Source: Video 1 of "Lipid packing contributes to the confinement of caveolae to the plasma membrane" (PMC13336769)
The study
The authors study caveolae, small Ω-shaped invaginations of the plasma membrane, in cultured cells. They use the small compound Dyngo-4a, known as a dynamin inhibitor, together with model membranes and simulations, to ask what governs caveola behaviour at the cell surface.

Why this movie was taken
It is the solvent control for the Dyngo-4a movie. It shows a mouse dynamin triple knockout fibroblast, treated with tamoxifen for 5 days to remove all three dynamins, serum-starved for 1 h, then given 0.1% DMSO for 30 min. The cell transiently expresses Cav1-GFP (white), which marks the caveola coat protein caveolin-1. TIRF microscopy shows only Cav1-GFP at or very close to the basal membrane, so a spot can change by moving sideways or by moving in or out of the thin illuminated layer. Single panel, live at 37°C; images about 3 s apart for 5 min, with a printed clock (h:min:s). Many movie frames are repeats. Scale bar 10 µm.

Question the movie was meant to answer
Without the compound, how do Cav1-GFP spots at the basal membrane behave over 5 min, in position and in how long they stay visible?

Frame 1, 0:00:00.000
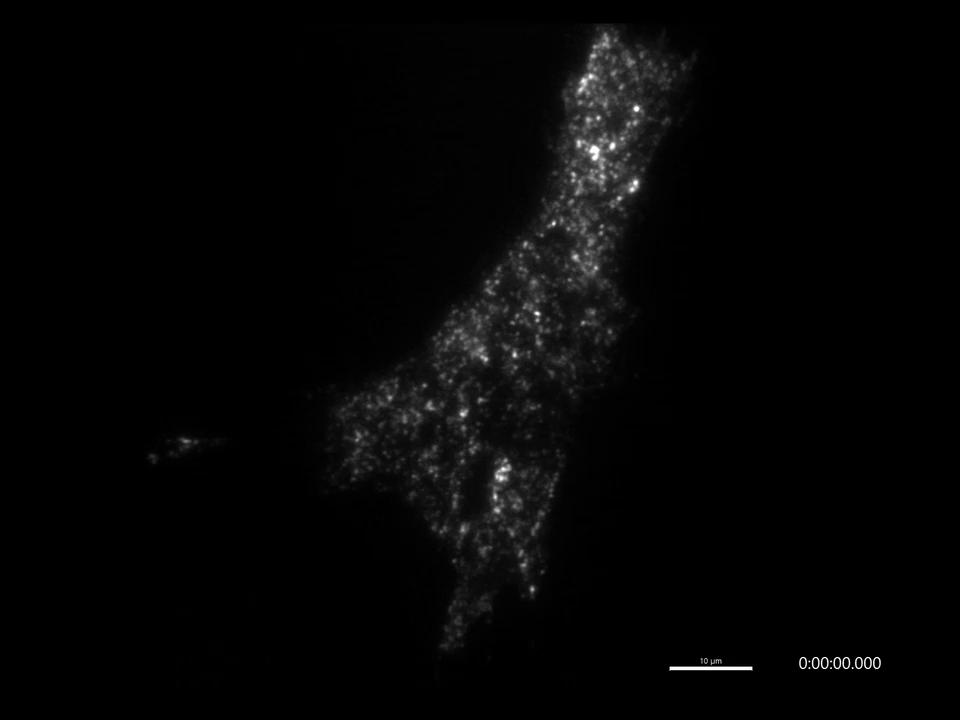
This fibroblast keeps many small caveolin-1 assemblies at its basal membrane, where Cav1-GFP appears as hundreds of puncta from the broad cell body out along the elongated arm. In other work, a caveola forms when caveolin oligomers inserted in the inner leaflet, cholesterol and cavins together bend the membrane into a bulb about 60–80 nm wide. Most caveolae stay joined to the surface by a neck, which EHD2 helps to stabilise, while a minority detach, travel as vesicles and fuse back. Dynamin's part in that detachment is disputed; this cell should lack all three dynamins, so any later effect of Dyngo-4a in such cells could not be blamed on dynamin. Here, with only DMSO, the cell sets the baseline for lateral movement and residence time.

At the start, Cav1 is abundant but uneven. Most puncta are small and dim, probably single caveolae or a few too close to resolve, whereas the few much brighter ones, in the arm and beside a dark gap in the lower cell body, are probably clusters or Cav1-rich endosomes near the membrane. Dark patches between puncta have either little Cav1 or membrane lifted out of the TIRF layer. One frame cannot separate surface-attached caveolae from vesicles just beneath, nor show which are mobile.

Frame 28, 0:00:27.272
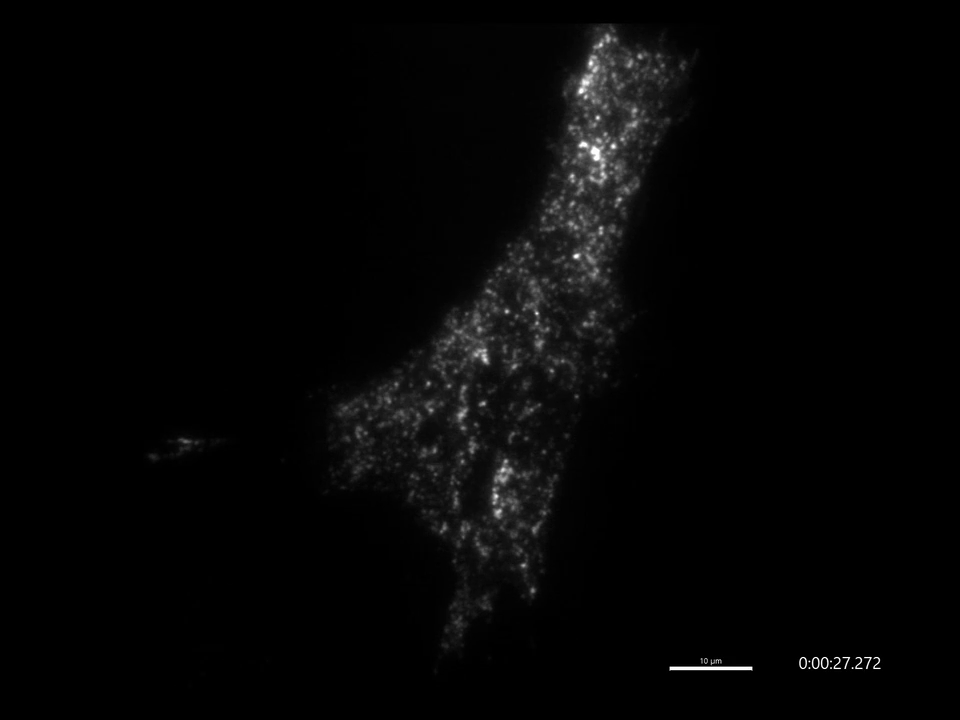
Over 27 s the cell keeps its overall Cav1 pattern while individual assemblies turn over at the basal surface, so two behaviours coexist. Some assemblies hold their place: the brightest cluster in the arm, the group beside the dark gap, a small mid-body cluster and a punctum at the base of the arm, present from the start and somewhat brighter by 9 s, all persist with only slight changes in shape. Others change quickly. Near the arm's outer edge, one bright assembly drops to a dim streak within 9 s, and another loses nearly half its signal but remains as a dimmer punctum. In the mid-body, a bright punctum is new by 6 s and still present at 27 s.

Bleaching or defocus would dim neighbours too, and they stay bright. The lost signal probably moved inward in vesicles or endosomes, or spread away laterally; the dense field hides which. The stable ones may be anchored caveola clusters. If the knockout is complete, this exchange does not need dynamin.

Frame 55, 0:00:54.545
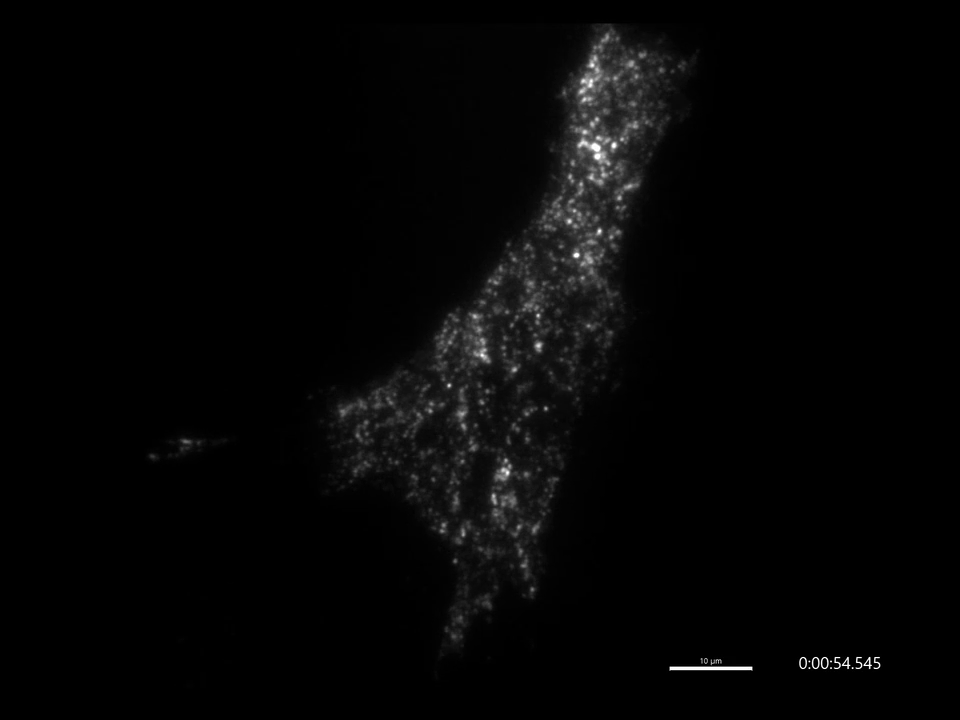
Caveolin-1 assemblies at the basal membrane keep showing a wide range of residence times, while the cell's overall Cav1 pattern holds. The punctum at the base of the arm stays within about 0.5 µm throughout this interval, and the large arm cluster also holds its place, so these assemblies are confined, perhaps by cortical actin or as caveola clusters. Just above that punctum, two dim neighbours give way to one bright punctum between about 30 and 36 s, which is still bright at 54 s; two caveolae may have come together, or a vesicle may have arrived beside them. Another punctum emerges by 48 s in a Cav1-poor patch toward the cell's straighter side and stays. Conversely, the mid-body punctum that was new at 6 s fades in place between 33 and 48 s, after roughly 40 s in view, as expected if it slowly withdraws or disperses.

The assemblies beside the dark gap also rearrange: their lower members dim while the upper ones stay bright, so the clusters are not fixed units. Cav1-GFP alone cannot show scission or fusion. Neighbouring assemblies change in opposite directions, which argues against a uniform focus shift.

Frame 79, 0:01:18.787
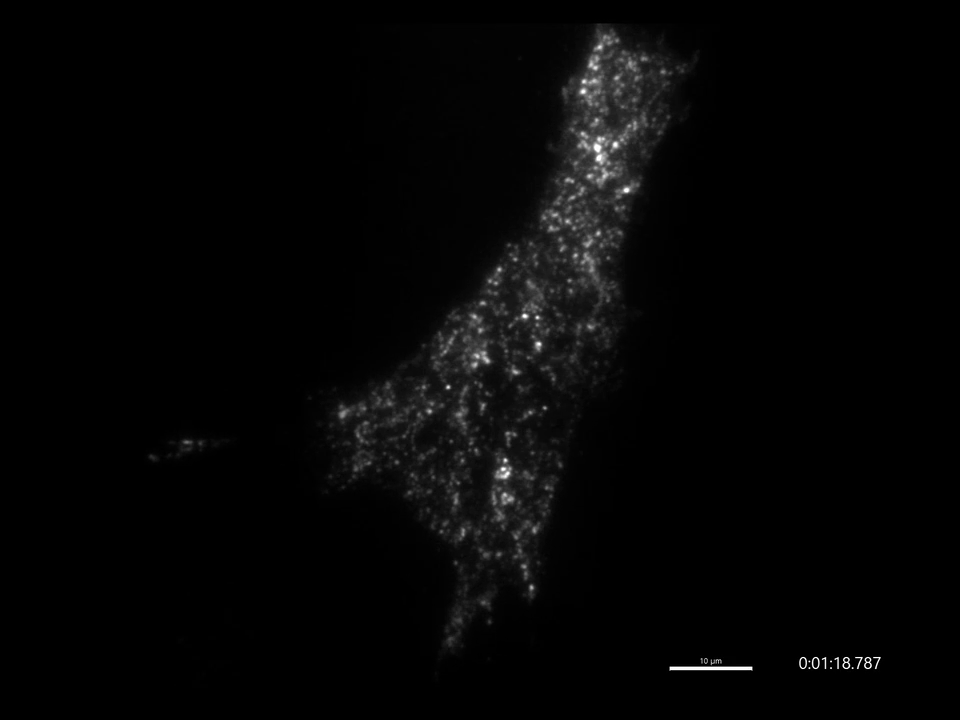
A caveolin-1 assembly that had looked anchored now loses about half its signal, so an assembly can stay confined and still shed material suddenly. The bright punctum at the base of the arm barely moves for about 70 s, then drops within one 3 s step between 1:09 and 1:12, leaving a dimmer punctum at the same place through 1:18. With no visible slide to a neighbouring position, part of a caveola cluster, or a vesicle just beneath it, probably moved inward, although fast break-up into dim units would look similar. The second punctum above it dims more gradually over the same period.

The cell also gains assemblies. A bright punctum appears at about 1:12 at the arm's outer edge, where only a dim streak remained, and another in the mid-body by 1:19. These could be arriving vesicles or endosomes, or merged neighbours. The members of the dark-gap groups rearrange into ring-like forms. Meanwhile the arm cluster, an isolated punctum in the left body and the lone punctum in the Cav1-poor patch hold their places. Gains and losses therefore continue locally, without dynamin if the knockout is complete.

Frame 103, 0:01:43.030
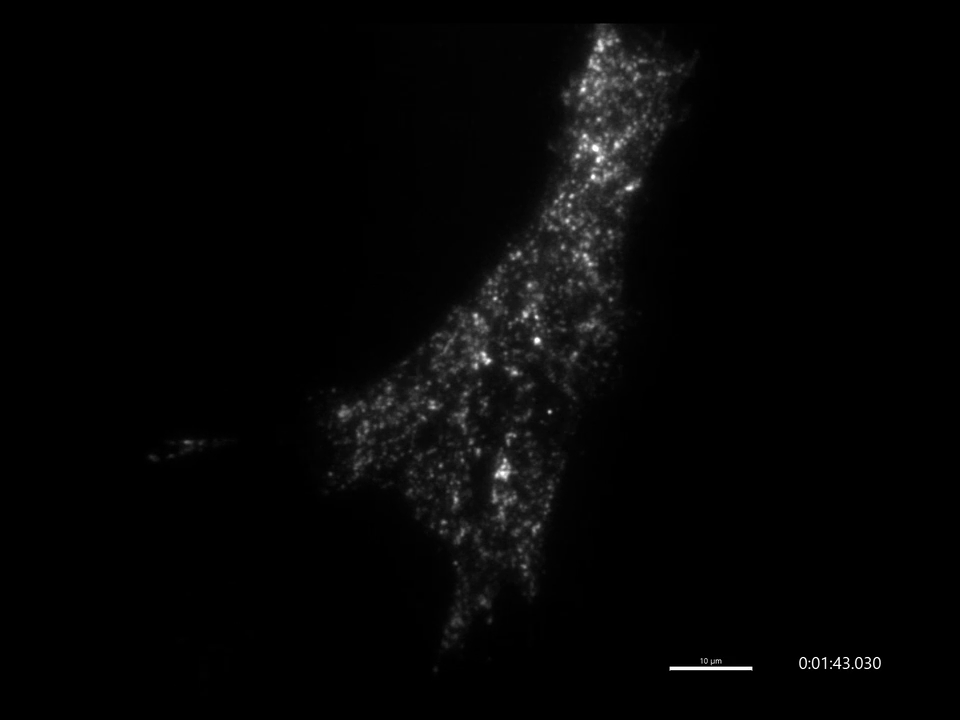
Caveolin-1 assemblies keep exchanging at the basal membrane, and one small area of the arm appears to host repeated visits. At the arm's outer edge, the assembly that arrived earlier stretches and dims to a streak by 1:24, a bright punctum is back by 1:33, and it elongates again by 1:43. A tubular Cav1-rich endosome tilting in and out of the TIRF layer, or successive carriers using one site, would both fit.

Elsewhere, the isolated punctum in the left body, seemingly anchored before, fades in place between 1:24 and 1:30. A very brief visit also occurs: a bright punctum in the lower left body is new at 1:24 and nearly gone by 1:36, as if a vesicle approached and left without settling. The bright mid-body punctum instead spreads into dimmer units by 1:27 that brighten again by 1:43, so it remodels rather than departs, while its neighbour just below becomes brighter and more compact. The lone punctum in the Cav1-poor patch drifts about 0.7 µm over 24 s, so slow lateral movement coexists with confinement and with losses that are probably inward.

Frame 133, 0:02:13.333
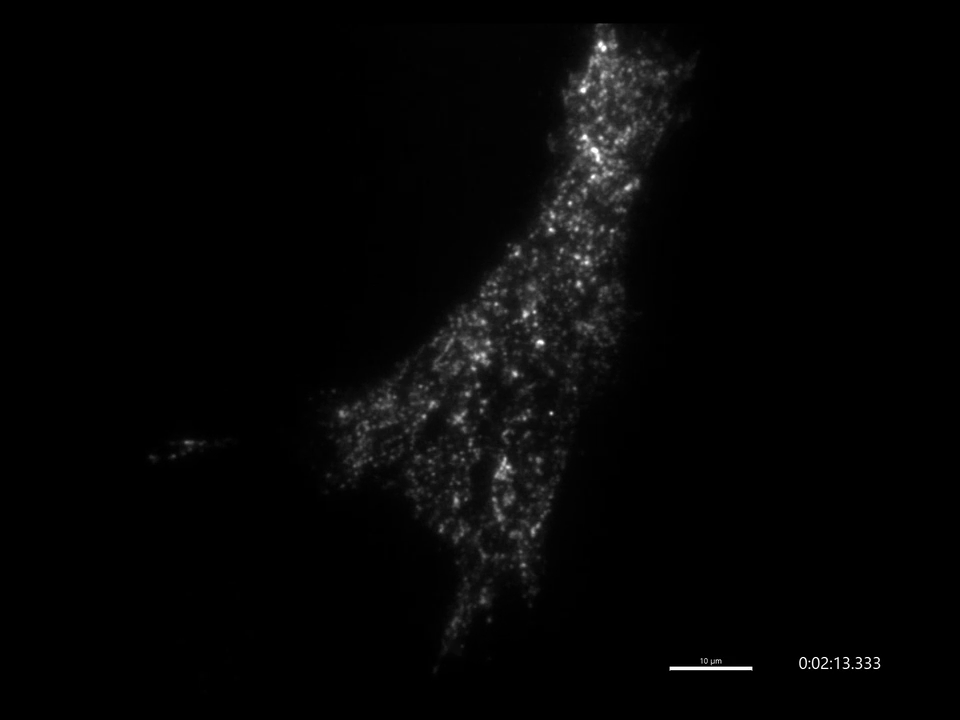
Caveolin-1 assemblies continue to make very brief visits alongside long residence. A bright punctum shows in the lower left body only at 1:46–1:49, within 1 µm of the earlier brief visitor, and another in the left body only at 2:01–2:04; both are faint or absent just before and after. A third, to one side of the upper dark-gap group, builds from about 2:01, peaks at 2:07 and dims by 2:13 with little movement. Such visits probably reflect vesicles or endosomes that approach the basal membrane and leave without settling, although a rapid lateral pass could explain the shortest.

By contrast, the bright mid-body punctum stays throughout, shifting about 0.5 µm and becoming less compact, and the lone punctum in the Cav1-poor patch stays almost still, now nearly a minute and a half after it emerged. A bright pair to the mid-body punctum's lower left disperses into dimmer units, while a nearby elongated assembly becomes compact by 1:58 and persists. At the arm's outer edge, the same site dims by 1:52 and is bright again by 1:55, adding to the evidence for a retained endosome or repeated docking. The upper dark-gap group also persists.

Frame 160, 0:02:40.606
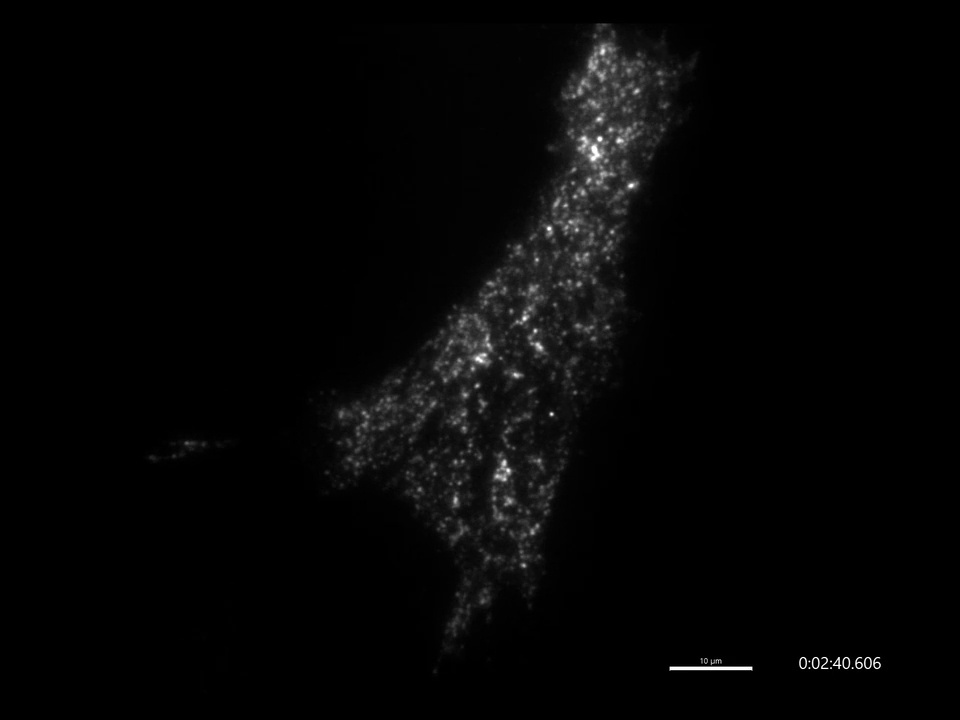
Caveolin-1 assemblies keep changing between compact and extended forms in this interval, so some apparent gains and losses are probably remodelling of retained material. At the arm's outer edge the streak seen up to 2:16 is a compact, very bright assembly by 2:22; it stays through 2:34 and is smaller and dimmer at 2:40. This return to the same site favours a retained Cav1-rich endosome changing shape or depth, although fresh arrivals remain possible.

The bright mid-body punctum does the opposite: compact until 2:16, it has dimmed by 2:22 and then spreads into a short string of dimmer units. That fits a caveola cluster dispersing or an endosome tubulating better than abrupt inward release. Higher in the arm, a bright punctum near the inner edge disappears between 2:16 and 2:22, with no obvious track.

The large arm cluster and upper dark-gap group persist, though their members rearrange. The overall Cav1 pattern holds, so exchange remains local.

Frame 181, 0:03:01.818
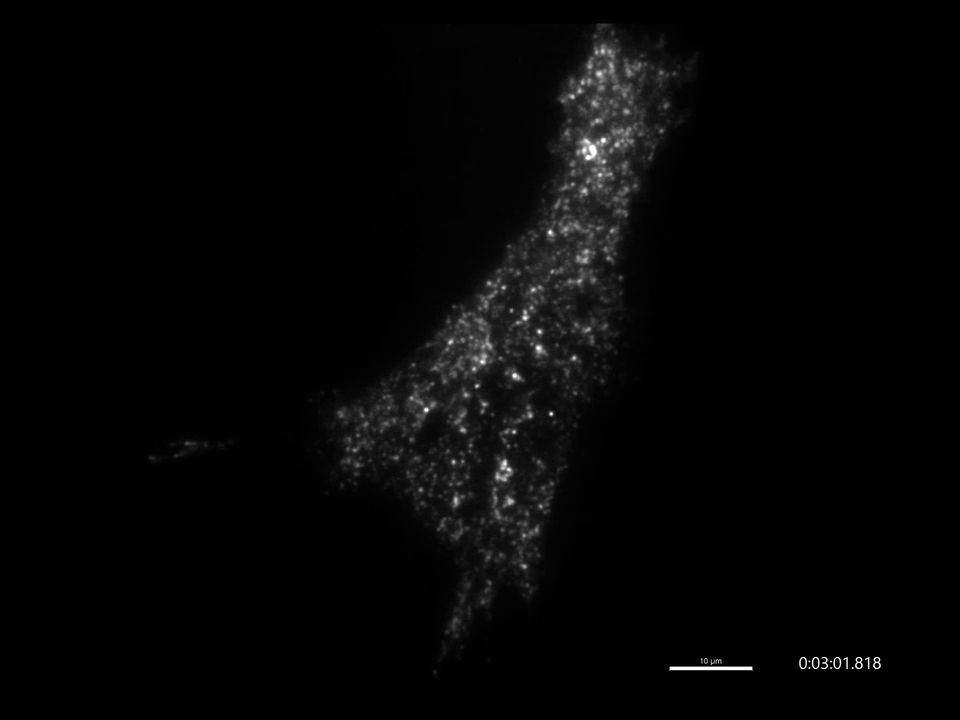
Caveolin-1 assemblies at the arm's outer edge now leave the basal surface more completely, while others hold position. The compact assembly there collapses within one 3 s step to a dim streak by 2:43, and no comparable one is back by 3:01. It probably moved inward, although rapid dispersal is possible. This longer absence weakens the idea of an endosome held continuously at that site, but one retained just deeper would still fit.

A bright punctum appears in the left body by 2:46 and is still there at 3:01, with varying brightness, so gains also continue. In the mid-body, two elongated assemblies become compact by 3:01, whereas the bright group to their left shrinks and dims. The large arm cluster opens into a small ring, probably caveolae or endosomes rearranging in place. The lone punctum in the Cav1-poor patch, easy to track without close neighbours, has been in view since 0:48 and hardly moves in this interval. Over more than two minutes it has shifted only about 1 µm, which supports long confinement with slow lateral drift for some assemblies.

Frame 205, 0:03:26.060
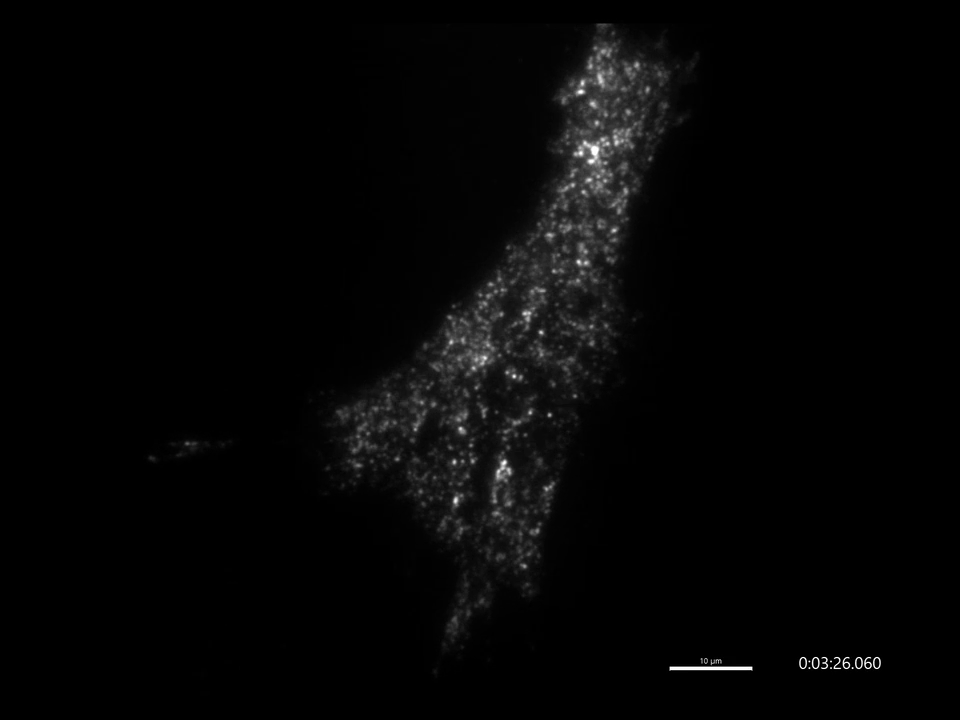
Caveolin-1 assemblies continue to differ in how long they stay at the basal membrane, even where their lateral movement is small. The left-body punctum that arrived by 2:46 holds its position at full brightness through 3:04, dims sharply by 3:07 and has sunk among its dim neighbours by 3:10, a residence of a little over 20 s. The lone punctum in the Cav1-poor patch, by contrast, has stayed within about 1 µm for more than two and a half minutes, although it is dimmer at 3:26. Position therefore does not predict departure: an assembly can be confined and then be lost within seconds, probably by moving inward, although break-up or a fast slide remains possible.

Clusters also remodel in place. A compact mid-body assembly opens into a short row of separate puncta by 3:13, as expected if several caveolae spread apart or an endosome tubulates. The ring in the arm closes into a compact body with smaller neighbours, and an assembly at the upper arm's inner edge brightens by 3:26. Exchange remains local while the overall Cav1 pattern persists.

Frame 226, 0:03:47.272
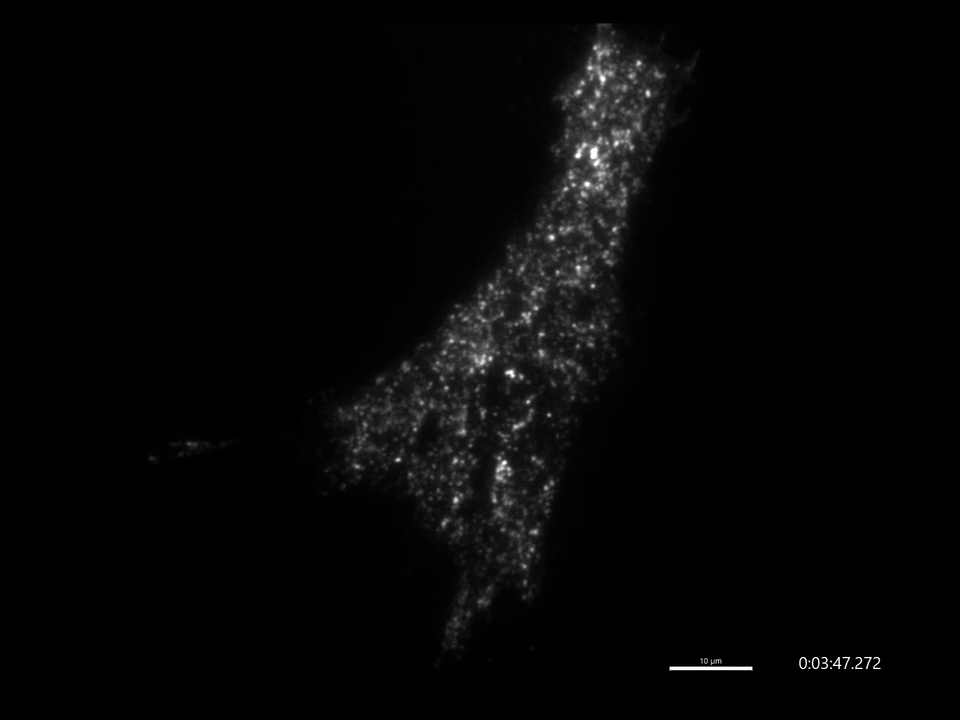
Caveolin-1 assemblies at the basal membrane keep forming, remodelling and dimming locally, and one now goes through much of that sequence in view. Near the outer edge of the upper arm, a faint punctum becomes bright within one 3 s step, by 3:29, and stays compact and almost fixed through 3:41. It elongates by 3:44, and by 3:47 it is dimmer and has shifted about 0.7 µm. A Cav1-rich endosome or vesicle that approaches, lingers and then tubulates or withdraws would fit, as would a caveola cluster that gathers and disperses.

The large arm cluster separates into several distinct bright units by 3:44 without drifting away, so its members are probably linked or confined together. The mid-body group becomes brighter and more compact, and a left-body punctum brightens gradually to its peak at 3:44, unlike the abrupt gain in the upper arm. Meanwhile, the assembly that had brightened at the upper arm's inner edge dims by 3:47. The lone punctum in the Cav1-poor patch, in view since 0:48, still hardly moves, which supports long confinement alongside this turnover.

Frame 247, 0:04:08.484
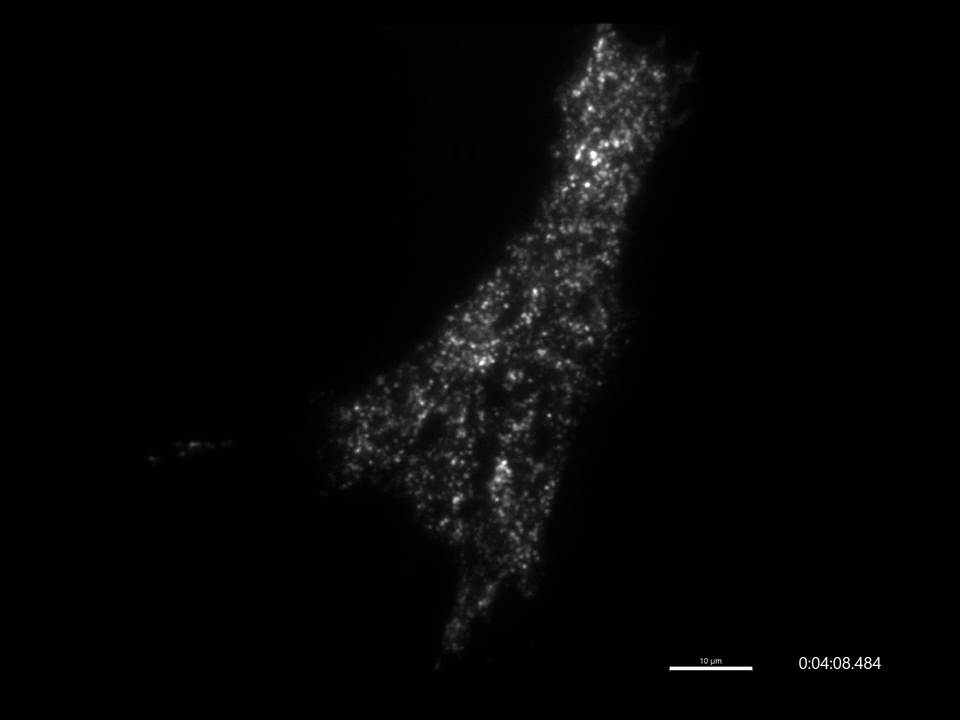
Caveolin-1 assemblies leave the basal surface gradually in this interval, fading in place over several images, without a cell-wide change. The mid-body group that had just become compact stays bright through about 3:53, spreads by 3:59, and by 4:08 is a small patch of dim puncta in the same place. That fits caveolae separating from a cluster, or an endosome fragmenting or backing away, better than a single vesicle departing. At the base of the arm, a bright punctum fades steadily without moving from about 3:53 and is lost by 4:08. A neighbour brightens to a peak at 3:56, then also fades in place. In the upper arm, the punctum that had elongated is lost by 3:59. Slow withdrawal from the membrane, or dispersal into dim caveolae, fits these fades better than an abrupt departure.

A left-body punctum is bright only around 3:56–4:02, another brief visit, while one in the mid-body gains brightness by 4:08. The arm cluster's largest unit shrinks, but the cluster, the punctum below it and the lone punctum in the Cav1-poor patch hold position. Confinement and local exchange thus still coexist under DMSO.

